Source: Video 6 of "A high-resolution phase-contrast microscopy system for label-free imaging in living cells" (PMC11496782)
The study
The authors adjust a commercial apodized phase-contrast (APC) microscope, which reduces the bright halos of ordinary phase contrast, and test how well it shows structures inside living, unstained cells.

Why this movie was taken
It belongs to the part of the study that films host cells after infection with Japanese encephalitis virus (JEV), without probes. The cells are Vero cells (African green monkey kidney), kept at 37°C and 5% CO2. Three areas are shown side by side: uninfected (left) and JEV-infected (middle and right). There is no fluorescent marker or stain; grey levels reflect phase differences arising from refractive index and thickness. Imaging used a 100× oil objective and 546 nm green light; the paper's APC images are background-subtracted. Frames are 0.2 s apart for 9.8 s, and the printed clock is in seconds. Scale bar 10 µm. The caption does not give the time after infection or virus dose; the related still figure used 24 h and MOI 2.1, so these are likely but not certain here.

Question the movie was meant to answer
What do the structures inside infected and uninfected cells look like, and how do they behave over about ten seconds?

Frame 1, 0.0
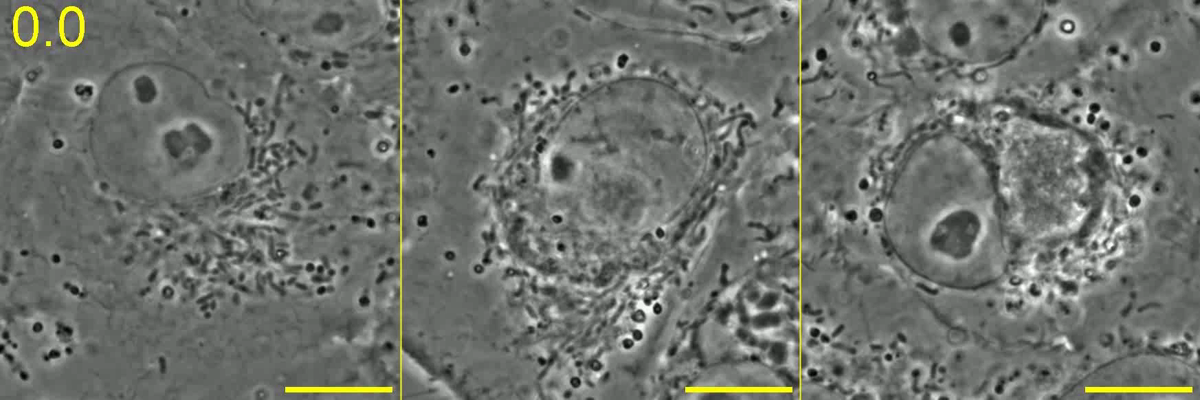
These are living Vero cells, and the film asks how infection with Japanese encephalitis virus reorganises their interior. Unlabelled contrast comes from differences in refractive index and thickness, so dense bodies stand out but their identity rests on shape. In the uninfected cell, a nearly round nucleus with one small notch in its envelope holds compact nucleoli, the sites of ribosome assembly, and short rod-like mitochondria cluster on one side of it and spread into the cytoplasm. The scattered round granules are probably lipid droplets or lysosomes.

JEV is a positive-strand RNA virus. In other work it concentrates ER membranes beside the nucleus, in Vero and other cells, and copies its genome there [PMC11915877]. Vero cells have lost their type I interferon genes, probably a main reason they resist viruses poorly [PMC4263300].

Both infected cells look reorganised. In the right one, a coarse granular mass sits against the nucleus, whose facing side is flattened as if pressed, while mitochondria and granules lie around the outside. In the middle one, a finer granular area adjoins or overlaps the nucleus, and mitochondria crowd around both. These masses are plausibly virus-induced ER membranes, though this image cannot show viral RNA or proteins, and a rounded patch over the middle nucleus could instead be an out-of-focus nucleolus. The right cell's nuclear envelope and large nucleolus remain distinct, so its nucleus has not broken down. Motion must be judged from later frames.

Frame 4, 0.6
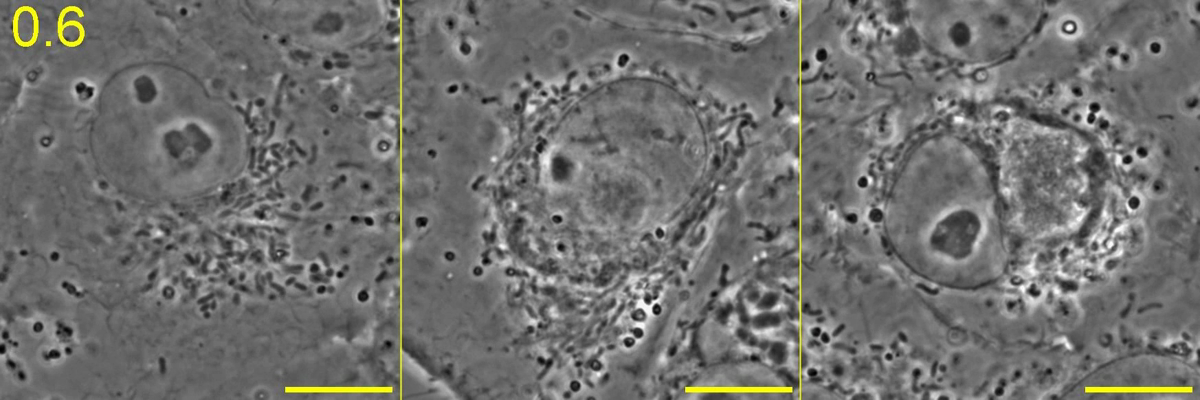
In the uninfected cell, cargo transport is already visible: a single granule beside the nucleus moves about 1.2 µm outward in 0.6 s, covering similar ground in each step. That is about 2 µm/s in one direction, too fast and too straight for ordinary diffusion of a body this size in crowded cytoplasm. It is probably a lysosome, endosome or lipid droplet pulled along a microtubule. Movement away from the nucleus would fit kinesin, but neither the track nor its polarity can be seen here. The granule's change from a solid dark body to a ring with a pale centre probably means it shifted in depth, not that its contents changed.

Other cargoes run at the same time. At the far margin of the mitochondrial cluster, two granules travel outward together by 0.8–1 µm, and a smaller one moves about 1 µm along the cluster's edge in a different direction. Granules beside these barely move, so separate runs, not bulk flow, explain the traffic. The nuclei, nucleoli and most mitochondria hold their places, as do the granular masses in both infected cells. Over so short a time, that says nothing yet about whether infection slows transport.

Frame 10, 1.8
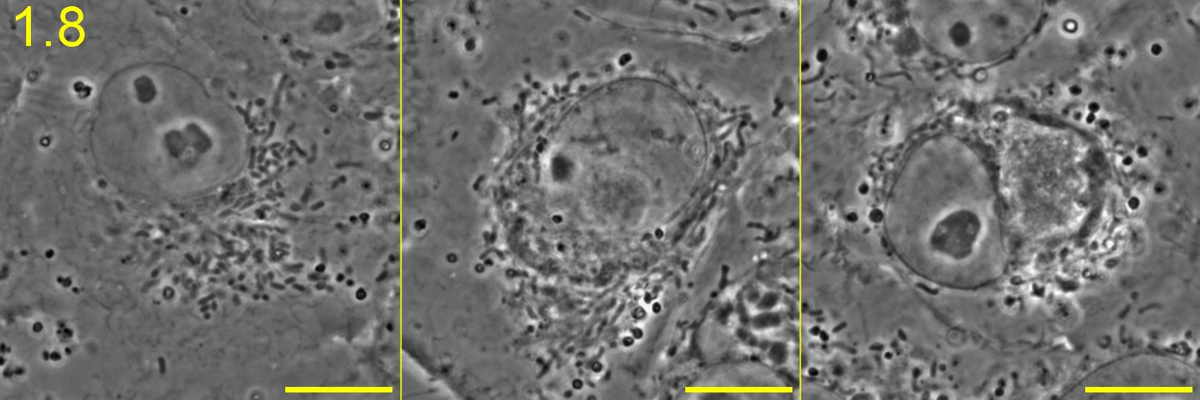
The moving granule in the uninfected cell has ended its run and reversed. Over about 0.4 s it travels roughly another 0.5 µm away from the nucleus, then returns through most of that distance, slowing until it is nearly still by 1.6–1.8 s. Run, reversal and pause are typical of cargo carrying both kinesin and dynein; in reconstituted systems, opposing motors alone can produce all three [PMC10662051]. Dynein could have pulled the granule back, but the slowing return would also fit passive recoil from a tether.

At the margin of the mitochondrial cluster, the two granules travelling together pause and then advance about 1 µm more, one behind the other. Along the cluster's edge, a second small granule now follows the first by about 1.5 µm. Cargoes in single file probably share a microtubule. Below the nucleus, another granule creeps about 0.5 µm.

Transport is visible in the infected cells too. A small granule at the middle cell's mitochondrial margin travels about 1.3 µm in 1.2 s, and in the right cell a dark granule slides about 0.7 µm along the outer side of the nuclear envelope. Infection has therefore not stopped organelle movement, while the nuclei and granular masses stay in place.

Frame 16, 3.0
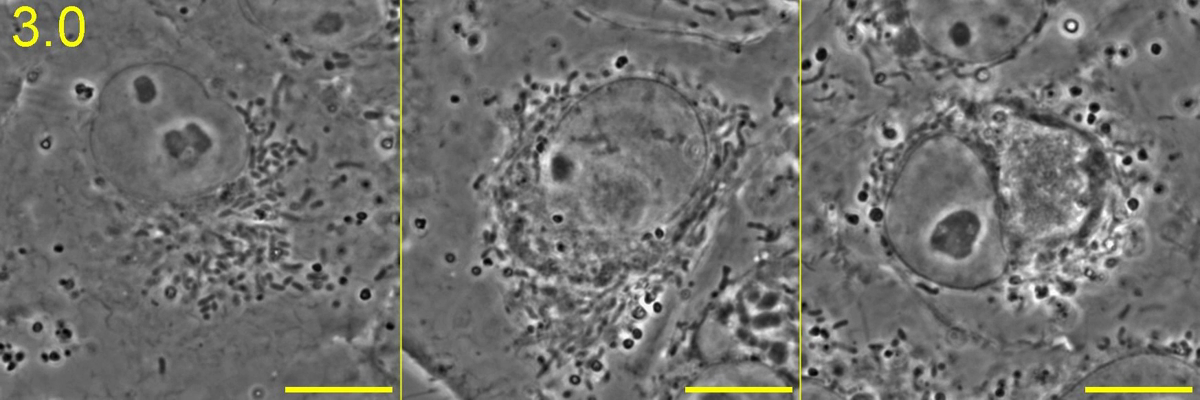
In the uninfected cell, a second granule is now being hauled inward, toward the nucleus and the mitochondrial cluster. It is probably the one that was creeping below the nucleus. It advances about 0.7 µm by 2.4 s, then turns toward the nucleus and covers roughly another 0.6 µm in a single 0.2 s step. After that it stalls and shifts back slightly. A burst near 3 µm/s in one direction suggests motor pulling, with dynein likely if the microtubules' plus ends point outward. The abrupt turn could mean a switch to a crossing microtubule, a bend in the track or release of a tether; no track is visible. Its neighbour and the ring-shaped granule stay almost still, so cargoes are still handled individually.

The right infected cell shows a clear run as well. A small body speeds along the outer side of the nuclear envelope, about 1.3 µm between 2.2 and 3.0 s, and closes up behind the dark granule, which itself advances about 0.7 µm the same way. At over 1.5 µm/s along one line, this is probably motor transport on a shared microtubule. In the middle cell, the small granule at the mitochondrial margin goes about 1 µm further. Nuclei and granular masses hold their arrangement.

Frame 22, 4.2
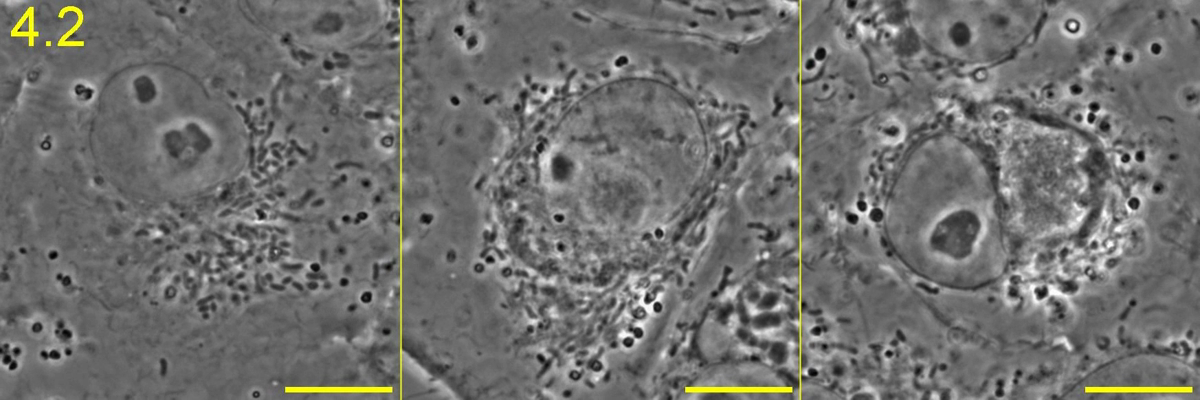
In the uninfected cell, the granule below the nucleus that had been heading inward has changed course and is now moving away from the nucleus. It hardly shifts until about 3.6 s, then picks up speed and covers roughly 0.5 µm between 3.8 and 4.2 s, more than 1 µm/s. A stall followed by accelerating outward travel is probably a change in which motors are winning, with kinesin taking over from dynein. Recoil from a stretched tether would be expected to start fast and slow down, so it fits less well here, although rebinding to another microtubule remains possible. The second small granule at the edge of the mitochondrial cluster covers another 1.2 µm, while other granules nearby stay still.

In the right infected cell, the dark granule travels about 1 µm along the outer side of the nuclear envelope, opposite the granular mass. Most of it comes between 3.0 and 3.6 s, at about 1.4 µm/s, and the granule then stops beside two others. The small body follows by about 0.7 µm and halts just behind it. Cargo in file moving and stopping together suggests a common track or obstacle, and this run lies against an infected cell's own nucleus. In the middle cell, the small granule at the mitochondrial margin has turned back. Nuclei and granular masses keep their form.

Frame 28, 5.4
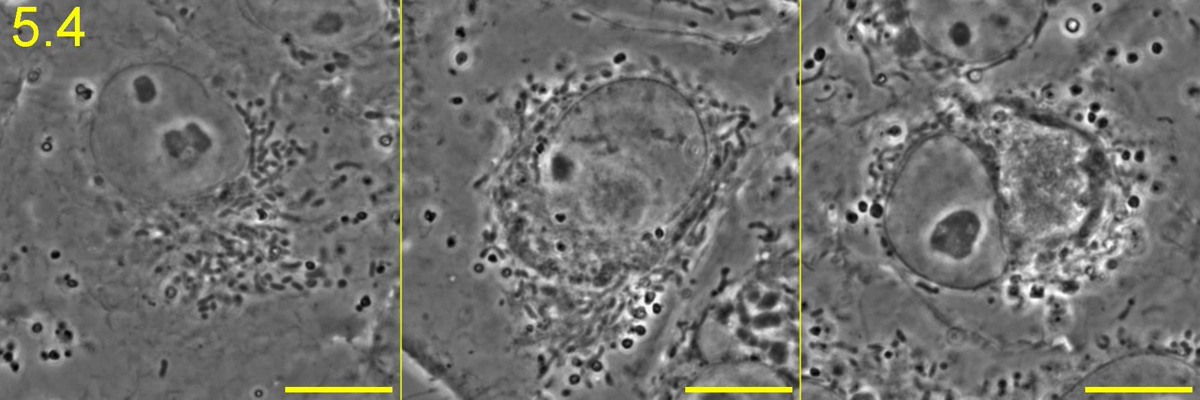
Organelle transport is now conspicuous in the middle infected cell's field. In the thin cytoplasm beyond the nucleus and mitochondria, one large granule travels about 1.7 µm in 1.2 s, sideways past the nucleus rather than toward or away from it. A smaller, fainter granule covers about 2.2 µm outward, nearly 3 µm/s at its fastest, so the two approach each other. Opposing paths only a few micrometres apart cannot come from a common flow; motors on microtubules are the likely cause. The small granule darkens as it goes, probably rising or sinking into focus.

A third granule covers about 1.2 µm, starting above 2 µm/s, slowing, and stopping by about 5.0 s. That could be a motor run ending or elastic recoil. It turns from a ring to a solid body as it starts, so it also changes depth. The granule between the first two paths barely moves. The border of the middle cell is unclear here, so these cargoes may not all be its own.

Beside the right infected nucleus, a second faint body follows the earlier path along the envelope by about 1.3 µm, which strengthens the idea of a shared track. In the uninfected cell, a dark granule starts toward the mitochondrial cluster, about 0.8 µm. Nuclei and granular masses stay in place.

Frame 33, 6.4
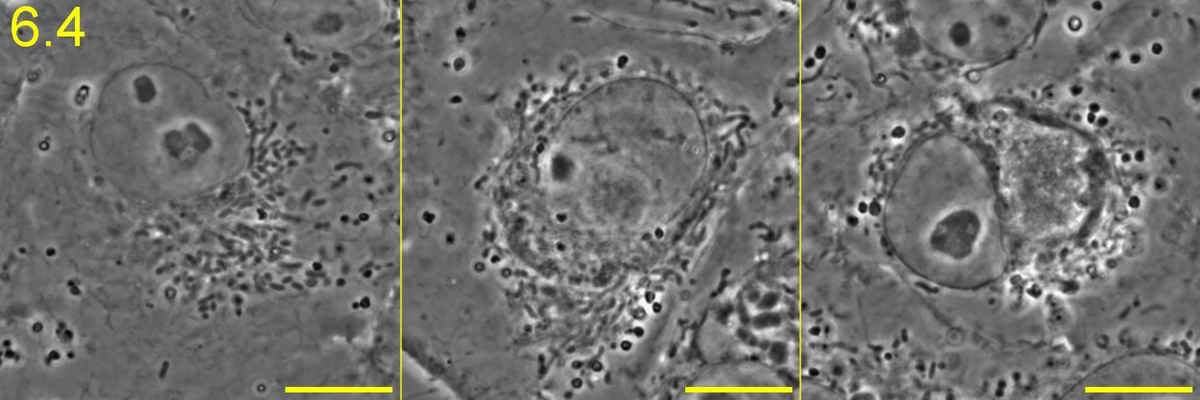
In the uninfected cell, two touching granules just outside the nucleus swivel about each other while the pair stays in place. They begin with one nearer the nucleus, draw into a compact shape around 5.8 s, and by 6.2 s lie end to end roughly along the nuclear border. The pair's centre shifts only about 0.2 µm. The turn is quick and then holds, so a motor probably pulls on one member while the other stays tethered, perhaps through a membrane contact. One granule rolling over the other in depth, or thermal turning, would look similar, and a paler third body may lie beneath them. Adjoining bodies do not show fusion.

Elsewhere in this cell cargo keeps moving. A dark granule heads inward to the mitochondrial cluster, about 1.3 µm in 1 s, while a small one leaves the cluster's edge at about 2 µm/s. Opposite directions at one time fit both motor types being active.

In the middle infected field, the small fast granule slips past the large one and goes about 0.9 µm further out, and the granule at the mitochondrial margin travels about 1 µm back toward where it began. Nuclei and granular masses in both infected cells keep their form, consistent with organelles shuttling around a stable framework.

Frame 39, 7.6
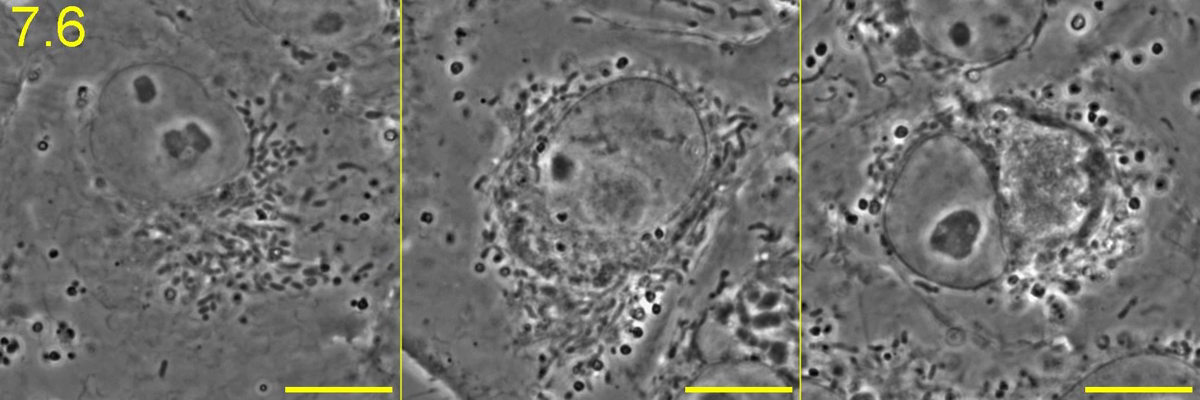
The touching granules beside the uninfected nucleus are in a quiet spell. The pair keeps its end-to-end arrangement, rocking only slightly before looking shorter and more upright at 7.6, when its lower member fades, probably by tilting in depth. Free thermal turning would be expected to keep changing the angle, so holding it for about a second favours attachment to each other and to a filament or membrane. The ring-shaped granule stays put with a much smaller body beside it. Such pauses are common between runs; in other cells, paused vesicles can stay bound to microtubules with their motors engaged [PMC12937800], but these frames cannot show whether that is so here.

The quiet is local. The dark granule heading for the mitochondrial cluster continues steadily inward for about 1.1 µm, near 1 µm/s, probably drawn by dynein. In the middle infected field, the small granule goes on outward for another 0.9 µm. Transport thus continues in both, at broadly similar speeds for these two cargoes.

The large nucleolus keeps its lobes and a small pale cavity, as expected for a structure that remodels over minutes or longer. The infected nuclei and granular masses hold their form.

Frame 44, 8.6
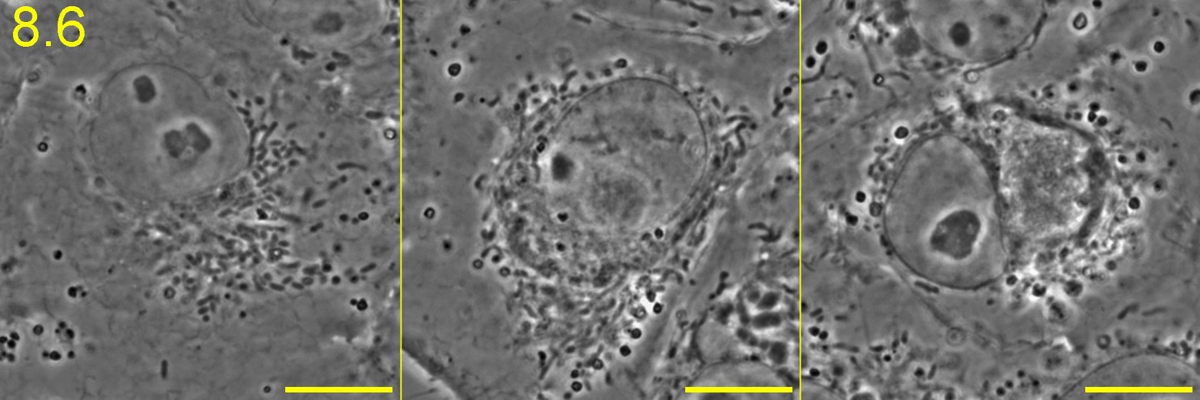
The touching granules beside the uninfected nucleus remain together, but the pair is tipping in depth or its members are sliding over one another. The lower ring-shaped member pales by 8.0, then tucks against the dark upper one, so their centres go from about 1 µm apart to roughly half that by 8.4–8.6. The pair itself barely travels, which fits tethered cargo being turned by a motor on one member or by thermal jostling. Fusion could also shorten a pair, but overlap in projection is simpler, and no mixing of contents can be seen. A small third body becomes visible on their nuclear side; it may have lain beneath them or risen into view. The granule below the nucleus creeps about 0.4 µm toward the mitochondrial side.

In the right infected cell, the dark granule that had joined two others beside the nucleus now leaves them, going about 0.7 µm back along the envelope. That reversal points to cargo that can be pulled either way along one path. In the middle field, a faint granule covers about 1.3 µm in 1 s to reach a darker one, and the granule at the mitochondrial margin makes another outward trip of about 1 µm before fading. Bidirectional transport therefore persists in both infected areas, while nuclei and granular masses keep their arrangement.

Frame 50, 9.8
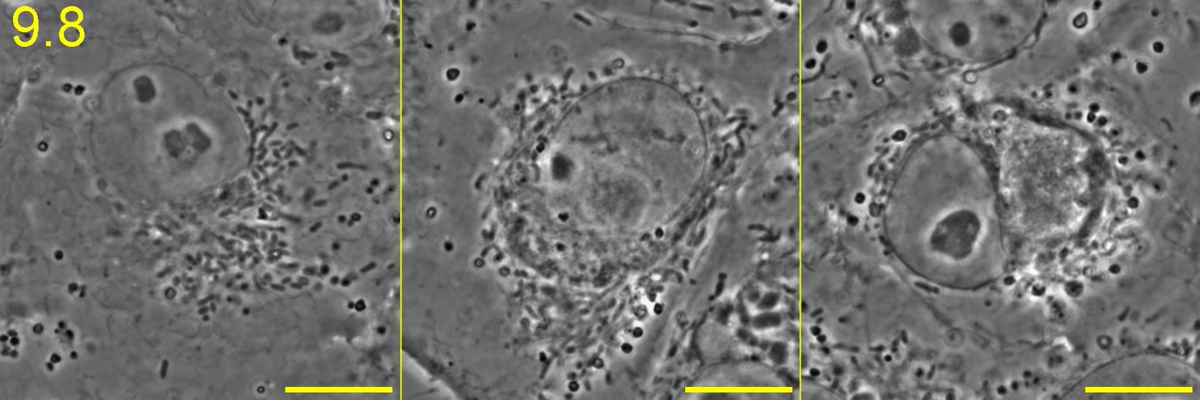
The touching granules beside the uninfected nucleus did not fuse. They swing out of overlap and resolve into two bodies again, their centres going from about 0.5–0.7 µm to 1 µm apart between 8.6 and 9.2. The paler member sharpens as it emerges on the side away from the nucleus, which supports tilt in depth or overlap. The pair then keeps a side-by-side arrangement through 9.8, with one granule nearer the nucleus, while the small third body on the nuclear side blurs out of focus. A quick turn followed by a hold again suggests tethering, though thermal turning remains possible.

Elsewhere in this cell, a round granule that had hardly moved travels about 1.2 µm to the tip of a mitochondrion and fades, and the inbound granule stops close to another dark one after a total journey of several micrometres. The ring-shaped granule and the dark granule below the nucleus barely move.

I see no run longer than about 0.7 µm in either infected cell over this last second, a lull after earlier traffic. The right cell's granular mass keeps the same fine speckle it had at the start, so its contents behave as a packed, anchored material rather than as freely moving particles. Infection appears to have reorganised the interior into a stable layout around which organelles still shuttle. Whether it alters transport rates cannot be judged from so few cells.

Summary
These Vero cells keep a stable internal layout while individual organelles move through it. In the uninfected cell, mitochondria cluster beside a nearly round nucleus. One granule ran outward at about 2 µm/s (0–0.6 s), then reversed and paused by 1.8 s. A second was pulled inward by 3.0 s, then moved outward at 3.8–4.2 s. Small granules left the mitochondrial cluster in single file (0–4.2 s), and another travelled inward to it for several micrometres (4.2–9.8 s). Neighbours stayed almost still, so motors on microtubules, probably kinesin and dynein, are more likely than bulk flow. From 5.4 to 9.8 s, two touching granules turned about each other, overlapped and separated again without fusing.

In both infected cells, a granular mass lies against or over the nucleus, with mitochondria and granules around it. The masses are plausibly ER membranes that JEV gathers beside the nucleus for genome replication, as shown in other work [PMC11915877]. They and the nuclei kept their form for 9.8 s. Organelles still moved: in the right cell, granules followed one another along the nuclear envelope (2.2–5.4 s) and one later turned back (8.6 s); in the middle area, granules shuttled at the mitochondrial margin and travelled 1.2–2.2 µm on partly opposing paths (4.2–5.4 s).

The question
The movie answers it partly. Structure is clear from 0.0 s: the uninfected cell has a nucleus with only a small notch and no granular mass, whereas both infected cells have one beside or over the nucleus. Comparing 0.0 with 9.8 s shows that these layouts persist; the right mass keeps even its fine speckle. Behaviour is clear for single granules: runs, reversals and pauses occur in all three areas, at 1–3 µm/s, so fast transport survives infection. About half of the compact dark granules followed in the uninfected area made a shift above 0.6 µm within 1.2 s, against about one in seven in each infected area. That is suggestive only, because the areas differ in crowding and granule type and each was filmed once. The movie cannot show whether infection slows transport, what the masses contain, or how they formed.

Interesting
1. The right infected cell's nucleus is flattened where it faces the granular mass. The mass may press on it, or the cytoskeleton may hold both in place; other work found that JEV's main perinuclear replication area fails to form without vimentin [PMC11915877]. The shape is clear; the cause is a guess. Hours-long imaging with labelled lamin, ER and viral double-stranded RNA, in cells with and without vimentin, would test this.

2. The masses differ: coarse and beside the nucleus in the right cell, finer and adjoining or overlapping it in the middle one. They could be successive stages of infection, or one structure at different depths, and part of the middle one could be an out-of-focus nucleolus. Confidence is low with two cells. Following single cells from infection, then correlative electron microscopy, could decide.

3. The uninfected cell's touching granules turned repeatedly yet stayed within about 1.2 µm of each other, suggesting a membrane contact or shared tether. Their closeness is clear, although a third body beside them and their overlap make identities less certain; a physical link is only moderately likely. Lysosome, endosome and lipid-droplet markers with fast volumetric imaging would identify them, and optical tweezers or loss of contact-site proteins would test the link.

